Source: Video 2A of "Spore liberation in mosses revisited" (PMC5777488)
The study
The authors film spore capsules of the moss Brachythecium populeum as they take up and lose water, and relate the shape changes of the outer teeth around the capsule mouth (outer peristome, or exostome) to tooth anatomy.

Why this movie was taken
It is part of the description of how one outer tooth behaves when humidity changes. All inner teeth and all but one outer tooth were removed. The capsule was held in tweezers, wetted in distilled water, then taken out and filmed in side view while drying in room air (about 25 °C, 39.5 % relative humidity). This is the earlier of two drying clips; Video 2B covers the later part. Single panel, greyscale, lit by incident light through a stereomicroscope; no stain or fluorescent marker. The high-speed camera ran at 1000 frames per second, with every seventh image stored for analysis; the clip is described as real-time. No clock or scale bar is visible in the two frames checked, and the exact frame interval of this file is not known. Outer teeth average about 306 µm long.

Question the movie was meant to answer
Does the position or shape of a wetted outer tooth change as it dries, and if so, how and how fast?

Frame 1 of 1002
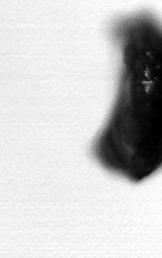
The system is the spore-release valve of a moss capsule, reduced here to one working part. In an intact *Brachythecium*, a ring of outer teeth surrounds the capsule mouth and overlies a more delicate inner ring. The mature teeth are dead; they consist of wall remnants left by neighbouring cell layers, so neither turgor nor metabolism can drive them. Work on moss peristomes attributes their bending to inner and outer layers that swell and shrink unequally [PMC11282784]. Wet teeth generally close over the mouth in this genus and drying teeth open it, but very dry air is not required: in *B. rutabulum* they reportedly start to open at 87 % relative humidity and are fully open at 69 % [PMC6303758]. With the neighbouring teeth removed, the experiment asks how one tooth moves as its own layers lose water, and how fast.

The capsule has just left the water, so the tooth is presumably still hydrated. No slender tooth projects freely from the dark capsule outline, which fits a tooth lying inward or against the rim, though I cannot identify it within the opaque, partly defocused tissue. The bright glints on the capsule may come from a wet surface. A remaining water film could also hold the tooth down by capillarity, so its starting position need not reflect wall swelling alone. A single frame shows no movement yet.

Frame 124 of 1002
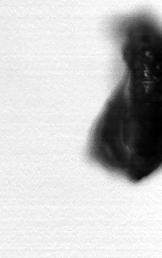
The wet mouth region is starting to change shape while the capsule itself stays still. The lowest point of the tissue and the glinting capsule wall keep their places, so this is local deformation, not slipping in the tweezers. The flank bulges progressively outward beside the mouth, turning from nearly straight to convex, while the outline above it sinks into a notch. The change is gradual and continuous, with no snap.

One reading is that the base of the remaining tooth has begun to bend outward as its wall layers lose water and shrink unequally, the expected direction for drying in this genus. But no free tooth can be traced yet, and a retreating water film would also deepen the notch and round the flank as its meniscus rearranged. Probably both contribute: water must leave the surface before the walls dry far, and surface tension may still be holding the tip down. A separate tooth lifting clear would favour wall bending.

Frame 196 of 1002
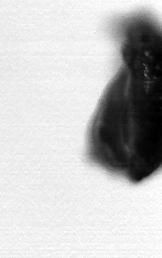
The flank beside the mouth keeps bowing outward, now mostly in its upper half. For almost the whole interval it moves slowly, at a pace that gradually slackens; any quickening is confined to the last frame or two. The lower corner, the lowest point and the glinting capsule wall barely move. The notch no longer deepens as I described earlier; the advancing flank is partly filling it from below, so its contact with the capsule creeps along as it bows.

This weakens the idea that a retreating water film is the main cause, because a film losing volume should draw its surface inward, although water shifting along the rim could still contribute. Slow outward bowing better fits a strip trying to bend while something at its upper edge restrains it. A paler band has become clearer just inside the flank and may be the edge of the tooth, or light refracted by remaining water. Probably the tooth's layers are shrinking unequally while capillary adhesion holds part of it, but no free tip has appeared to confirm this.

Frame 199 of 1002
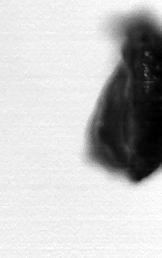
The flank has now moved faster than before: in only three frames its upper end has advanced along the capsule side, closing more of the notch, and its upper half has lost its slight kink. The capsule glints and lowest point stay put, so this is again local motion. The upper end, which had only been creeping along the capsule, is clearly the mobile part, while the lower corner stays anchored.

A sudden shift after slow bowing suggests that a restraint gave way. Probably bending stress had built up as the tooth's layers shrank unequally, and part of its edge slipped along the capsule as capillary adhesion weakened. The paler band inside the flank now reaches higher, consistent with a tooth edge being carried along. However, the contact line of a remaining water film jumping to a new position could look much the same, and the band could be refraction. No free tip has separated, so release of the tooth is not yet shown.

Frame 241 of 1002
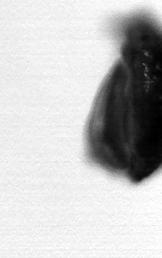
The mouth region has gone back to slow, continuous deformation after the quick shift, and it is losing speed. The whole upper half of the flank, including its upper end where it meets the capsule, keeps advancing, more than half of it early in the interval, and settles into a smooth arc. The lower corner and capsule tip hold still. A brief slip followed by decelerating motion fits an edge relaxing against a new contact point, where the restraint still holds; stress may be building again, but the motion does not show it.

The clearest change is optical: a paler, translucent strip just inside the flank widens and brightens gradually, and its boundary with the dark core becomes sharper and straighter. A thin layer is therefore becoming distinguishable from the opaque tissue. It could be the tooth's edge bending or turning away from the rim as its wall layers shrink unequally, or a water film whose bulging surface transmits more light. Without tooth surface detail or a free tip, I cannot choose between them, and the tooth has not visibly opened.

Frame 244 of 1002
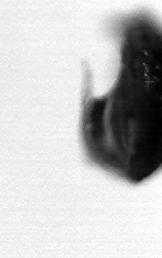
The outer tooth has come free. Within three frames the mobile upper end of the flank pulls away from the capsule, first as a blunt corner still joined to it by liquid, then as a slender, pale tip standing clear. The lower part hardly moves, so the tooth is hinged there and swings outward from the mouth. Drawn between tooth and capsule is a smooth concave edge, almost certainly a meniscus: water still fills the lower gap.

This supports capillary restraint. The drying tooth probably stored elastic bending stress until the water bridge failed, then sprang out. Such speed suits elastic release better than wall drying. The water level falls too abruptly for evaporation; the smoothed lower outline suggests some water moved toward the base. My either-or choice between tooth and water film was wrong: the flank was apparently the tooth with water held behind it. The pale band's sudden rearrangement suggests refraction rather than the tooth's edge.

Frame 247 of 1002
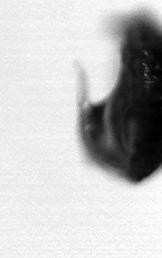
The freed tooth keeps opening, but more slowly than during its release. Its tip swings from leaning slightly inward to leaning slightly outward, while the stretch beside the trapped water moves much less and the base stays almost fixed. Most of the stored elastic bend was therefore probably released when the tip broke away; the rest is coming out against the water still bridging the lower gap.

The meniscus drops toward the base on both tooth and capsule, exposing a little more tooth. Widening of the gap would lower the same volume of water, and draining along the rim could add to it; evaporation probably contributes little over so few frames. As the bridge shortens, less of the tooth is held, so retreating water and opening tooth can help each other. A new glint just above the waterline may be leftover film on the tooth. The pale band in the gap now ends lower, at the meniscus, which supports refraction through water.

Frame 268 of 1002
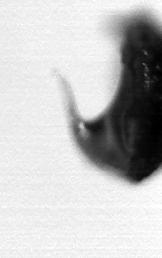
The outer tooth keeps opening as a lever hinged at its base. Its blade swings about 11 degrees away from the mouth, fast at first and then slowing markedly, to roughly a third of its initial pace by the end, while the free part largely keeps its shape, including a slight outward curl at the tip. Most of the change in bending therefore lies lower down: the sharp bend near the base opens into a smooth curve, as expected if basal wall layers are shrinking unequally or stored elastic strain is being released there.

The meniscus keeps retreating toward the base, leaving roughly a quarter to a third more of the tooth exposed. This smooth, decelerating, coupled motion suggests that the quick elastic recoil is running out and the tooth now moves at the pace set by the remaining water, with widening of the gap, drainage and some evaporation all possible. The lower flank also draws in slightly, so an outer film may be thinning there. The pale band fades as the water changes shape, again favouring refraction. The glint travels down with the waterline, so I would now attribute it to the wet contact edge rather than film left above it.

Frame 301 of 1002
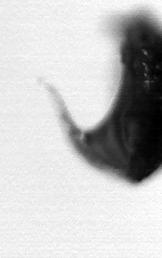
The outer tooth keeps swinging away from the mouth, but it is now slowing gently: its tip covers more distance in the first half of the interval than in the second. The free blade largely keeps its form, with the tip still curled outward, and the basal corner hardly shifts. The hinge therefore remains in the stretch at and below the waterline, where the walls are still wet.

The meniscus sinks further while staying attached to both tooth and capsule, so the water bridge still restrains the base. The tooth probably holds a moving balance, its outward bending tendency set against a weakening capillary pull. That fits this slow creep better than free elastic recoil, though drying of the exposed walls could also add bending. The newly uncovered stretch looks darker and faintly uneven, possibly the thicker, cross-ridged part of the tooth or leftover film. The glint dims but still follows the waterline, supporting its origin at the wet contact edge.

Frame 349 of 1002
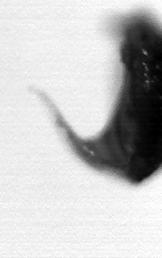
The tooth opens further while gradually losing speed, swinging about 6 degrees, with slightly more of it in the first half of the interval than in the second. The blade rotates outward largely as a unit, while the basal corner and the lowest point of the capsule stay fixed, so the bending remains concentrated in the wet lower stretch.

The water bridge shrinks with it: the meniscus sinks and also draws back toward the capsule wall, exposing more of both surfaces. Both motions slow together, which fits a tooth near balance between its outward bending tendency and capillary pull, with further opening probably paced by drainage and evaporation. However, slow relaxation of the wet walls could look similar.

The glint corrects my earlier reading: it brightens, stretches down the inside of the tooth and breaks into spots clearly below the waterline, so it does not simply mark the contact edge. Reflection from the water's curved side surface, or from tooth ridges under a thinning film, is more likely.

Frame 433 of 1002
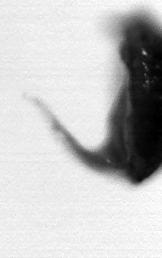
The outer tooth is still opening, but only slowly. It swings about another 5 degrees outward and down, with the tip covering about half as much in the second half of the interval as in the first, while the blade keeps its form and the basal corner stays put. The meniscus sinks toward the base and slows in step, leaving a shallower pool with more of the tooth exposed. The outward bending tendency of the tooth and the capillary pull are probably close to balanced, with the remaining water still wetting the hinge; a tooth already near its unloaded shape would look similar.

The mouth side changes more. As water draws back, its smooth curve becomes steep and angular, and a thin, triangular layer emerges, separated from the dark capsule by a fine pale line. I had treated this surface as the capsule wall, but the bridge may attach to a separate layer there, perhaps the stump of the removed inner peristome or rim tissue. Its sharp edge suggests solid material, though a pinned water film remains possible.

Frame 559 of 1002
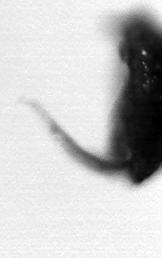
The outer tooth has nearly lost its water bridge, yet it opens only a little further. The meniscus retreats early in the interval from a rounded pool to a narrow corner where tooth meets capsule, then barely changes, while the tip creeps slightly outward and down without any spring. This weakens my earlier balance reading: strong capillary restraint should have let the tooth swing noticeably as the bridge shrank. The tooth is more likely near its unloaded shape for its present hydration, with further bending paced by water leaving the walls themselves. A little water in the corner, or within the wet hinge, could still restrain it.

The exposed base now shows as a smooth arc, nearly perpendicular to the capsule, with the blade curving back upward. The pale line behind the mouth-side layer fades to a short remnant, so it was probably light passing through water; the layer's outer edge largely persists, favouring solid rim or inner-peristome tissue.

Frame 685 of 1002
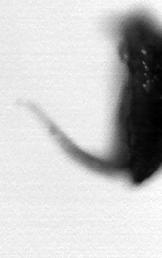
The outer tooth has almost stopped moving, while the tissue beside it keeps losing water. The tip creeps only slightly further outward, the blade keeps its form, and the basal arc holds its place. Loss of the last visible bridge water therefore releases no spring, which strengthens the view that the tooth is near its unloaded shape for its present hydration. Further bending would have to wait for water to leave the walls, though a little hidden in the basal corner could still restrain it.

The mouth-side layer gradually thins and draws back toward the capsule, its bulging flank becomes straighter, and the last pale remnant near the tooth base disappears. I earlier took its persistent edge as a sign of solid tissue; this retreat suggests that much of it was a water coat over rim or inner-peristome remnants, though shrinking tissue would look similar. The tooth also turns paler, probably as surface water leaves, but a slight focus change could contribute.

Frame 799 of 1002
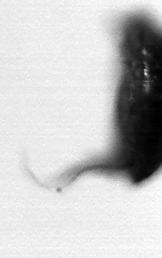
The outer tooth has started a second, larger movement, now probably driven by its own walls drying. Its near-standstill was a pause, not the end of opening. After a slow start the blade swings outward and down, gathering speed until the end of the interval, with no visible water bridge left to release. This fits a delay while surface water cleared, followed by unequal shrinkage of the wall layers.

The blade no longer keeps its form. The basal half straightens, then arches past horizontal, while the distal half loses its outward curl and bends back toward the mouth, giving an S. A dark speck, perhaps a spore or debris, rides along near the junction and serves as a landmark. Opposite bends suggest that layer thickness or wall-fibril orientation differs along the tooth.

Midway through the swing, the distal blade opens into two fine strands with clear background between them and separate tips; both curl toward the mouth, then overlap again by the end. Separate tips favour two strands, either lengthwise halves of a split tooth or a second, overlooked tooth lying against it, over the two margins of one curled blade, though the faint lower strand leaves some doubt. The mouth-side tissue also changes outline, probably as it dries.

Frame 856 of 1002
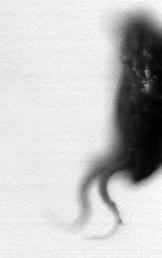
The outer tooth keeps bending backward, and the two strands first seen toward its tip now part along the blade as well. Steady motion, only slightly slower late in the interval, without a spring, fits unequal shrinkage of drying wall layers. The base arches more tightly, so the sharper strand swings past straight down and curves back toward the capsule exterior, while its thin end still bends the opposite way. This deepens the S and strengthens the idea that wall structure differs between base and tip.

The strands, which overlapped at the start, separate along the mid-blade, and the visible fork then moves toward the base. Clear background between them and separate tips strengthen the case for two strands. The tooth may have split lengthwise, perhaps along the middle seam that outer teeth of this group carry [PMC11282784]; alternatively, a second, overlooked tooth was overlapping or stuck to it. Similar arched shapes suggest similar layering, but one strand lies out of focus, so their connection and the true extent of separation remain uncertain.

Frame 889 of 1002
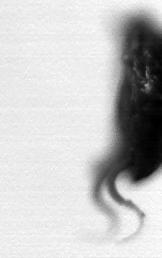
Both strands keep bending backward, but more slowly: the speck moves at roughly two thirds of its earlier pace, so the swing is losing speed without yet having reached an endpoint. The sharp strand's arch tightens near the base and along the thicker stretch up to a small knob. Beyond it, the thin end mostly keeps its opposite curl and is carried around almost as a unit, with the dark speck swinging toward the capsule exterior. Most new bending therefore lies in the basal half, probably because its wall layers still lose water and shrink unequally, while the tip changes little, perhaps because its thin walls have already dried.

The defocused strand follows with nearly the same S-shape and keeps pace, so it is not being left behind. The visible fork no longer advances clearly toward the base, which gives no support to an ongoing split. Matching movement fits two already separated halves of one tooth or an overlooked neighbouring tooth, and the blurred bases cannot settle which. Either way, similar layering would give both the same response.

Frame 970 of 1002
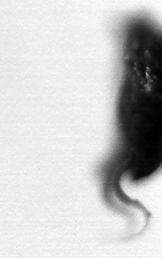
The two strands stop moving together. The sharp strand bends backward a little more early in the interval, then stands essentially still for well over half of it, with its arch, knob and speck holding their places. The defocused strand slows too, but goes on creeping toward it, so the gap narrows and its base-side end closes over. The sharp strand may be near its shape for the room humidity, while the other's walls are still drying and shrinking unequally. A plateau is not proof of dryness: this tooth has paused before, and water held in the thick base could still move it.

The closing gap corrects my use of the fork as a guide to splitting: its apparent position depends partly on how the strands overlap in side view. Slow twisting at the base could also carry the blurred strand inward without much bending. Their different timing shows that they can move partly independently, as either separated halves or neighbouring teeth could.

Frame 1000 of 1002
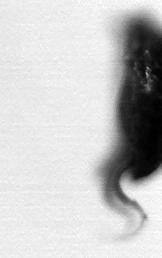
The sharp strand has reversed direction. Its distal part now swings away from the capsule exterior, carrying the dark speck back toward the blurred strand, most noticeably at first and more slowly later. The knob follows only slightly and the tight basal arch hardly changes, so the new bending lies mainly beyond the arch. The blurred strand stays nearly still, so this time the narrowing gap reflects the sharp strand's return.

This corrects my suggestion that the sharp strand was near its dry shape: the plateau was more likely a turning point. Probably one wall layer dried and shrank first, driving the backward bend, and the slower layer is now catching up and partly cancelling it. Differences in thickness along the tooth could start that catch-up in the thinner distal region. Slow twisting could mimic such a small shift in side view, and the clip ends too soon to show whether the base will straighten too.

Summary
Moss outer teeth are dead wall plates. Work on peristomes attributes their movement to layers that swell and shrink unequally, so drying bends them [PMC11282784]. Here the wet tooth initially lay against the capsule mouth, with water held behind it. It bowed outward slowly (frames 1–241), slipped briefly (196–199), then its tip broke free within three frames (241–244), probably releasing elastic stress stored against capillary adhesion. It opened ever more slowly as the water bridge shrank, its angular speed falling about twentyfold between 245 and 433, and nearly stopped by 559–685.

A second, larger movement began soon after frame 700, with no visible bridge left, so wall drying probably drove it. The base arched backward past the capsule rim while the distal part bent the opposite way, forming an S. Two strands with separate tips showed briefly (about 743–775) and then parted along the blade (856). The sharp strand stood still from about 910 to 967, then partly reversed distally by 1000. If each frame is one stored image (7 ms), the whole sequence lasted about 7 s, but this interval is unconfirmed.

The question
Both position and shape change, and the movie shows this clearly. The tooth goes from closed against the mouth (frame 1) through release (241–244) and outward opening (349) to an S (799) and backward arching beyond the rim (856–1000). The rate is uneven: slow bowing, abrupt release, slowing, near-standstill, renewed bending that accelerates to about frame 820 and then slows, and a small return.

The mechanism and absolute speed are answered only partly. At 7 ms per frame, tip release would take about 20 ms and the later swing (about 710–910) about 1.4 s. Surface water confounds the early motion, wall layers are not resolved, the two strands remain unexplained, and the clip ends during a reversal. The later clip of the same specimen (Video 2B) shows that return continuing, with the basal arch straightening too.

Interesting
First, capillary water may latch the tooth and make opening abrupt. I am fairly confident of adhesion, given the meniscus at frame 244, but not of its importance in nature. The intact capsule in Video 3B likewise stays closed under a water drop and opens only after the drop has gone, although its tooth walls may simply stay wet until then. Drying teeth from humid air without liquid water, or with added surfactant, should remove or weaken the jump.

Second, base and tip bend oppositely (799–1000), and the distal part later reverses. The shape change is clear; regional differences in layer thickness or fibril orientation, with layers drying at different rates, are a moderately confident guess. Sectioning and polarised-light imaging along the tooth, plus filming separated base and tip pieces through humidity steps, would test it.

Third, two similarly shaped strands first move together and later differ in timing (743–1000). They could be halves of a tooth split along its median line or an overlooked neighbour; I am unsure. Electron microscopy of the same capsule and a second camera angle would decide, and repeated cycles would show whether splitting accumulates.

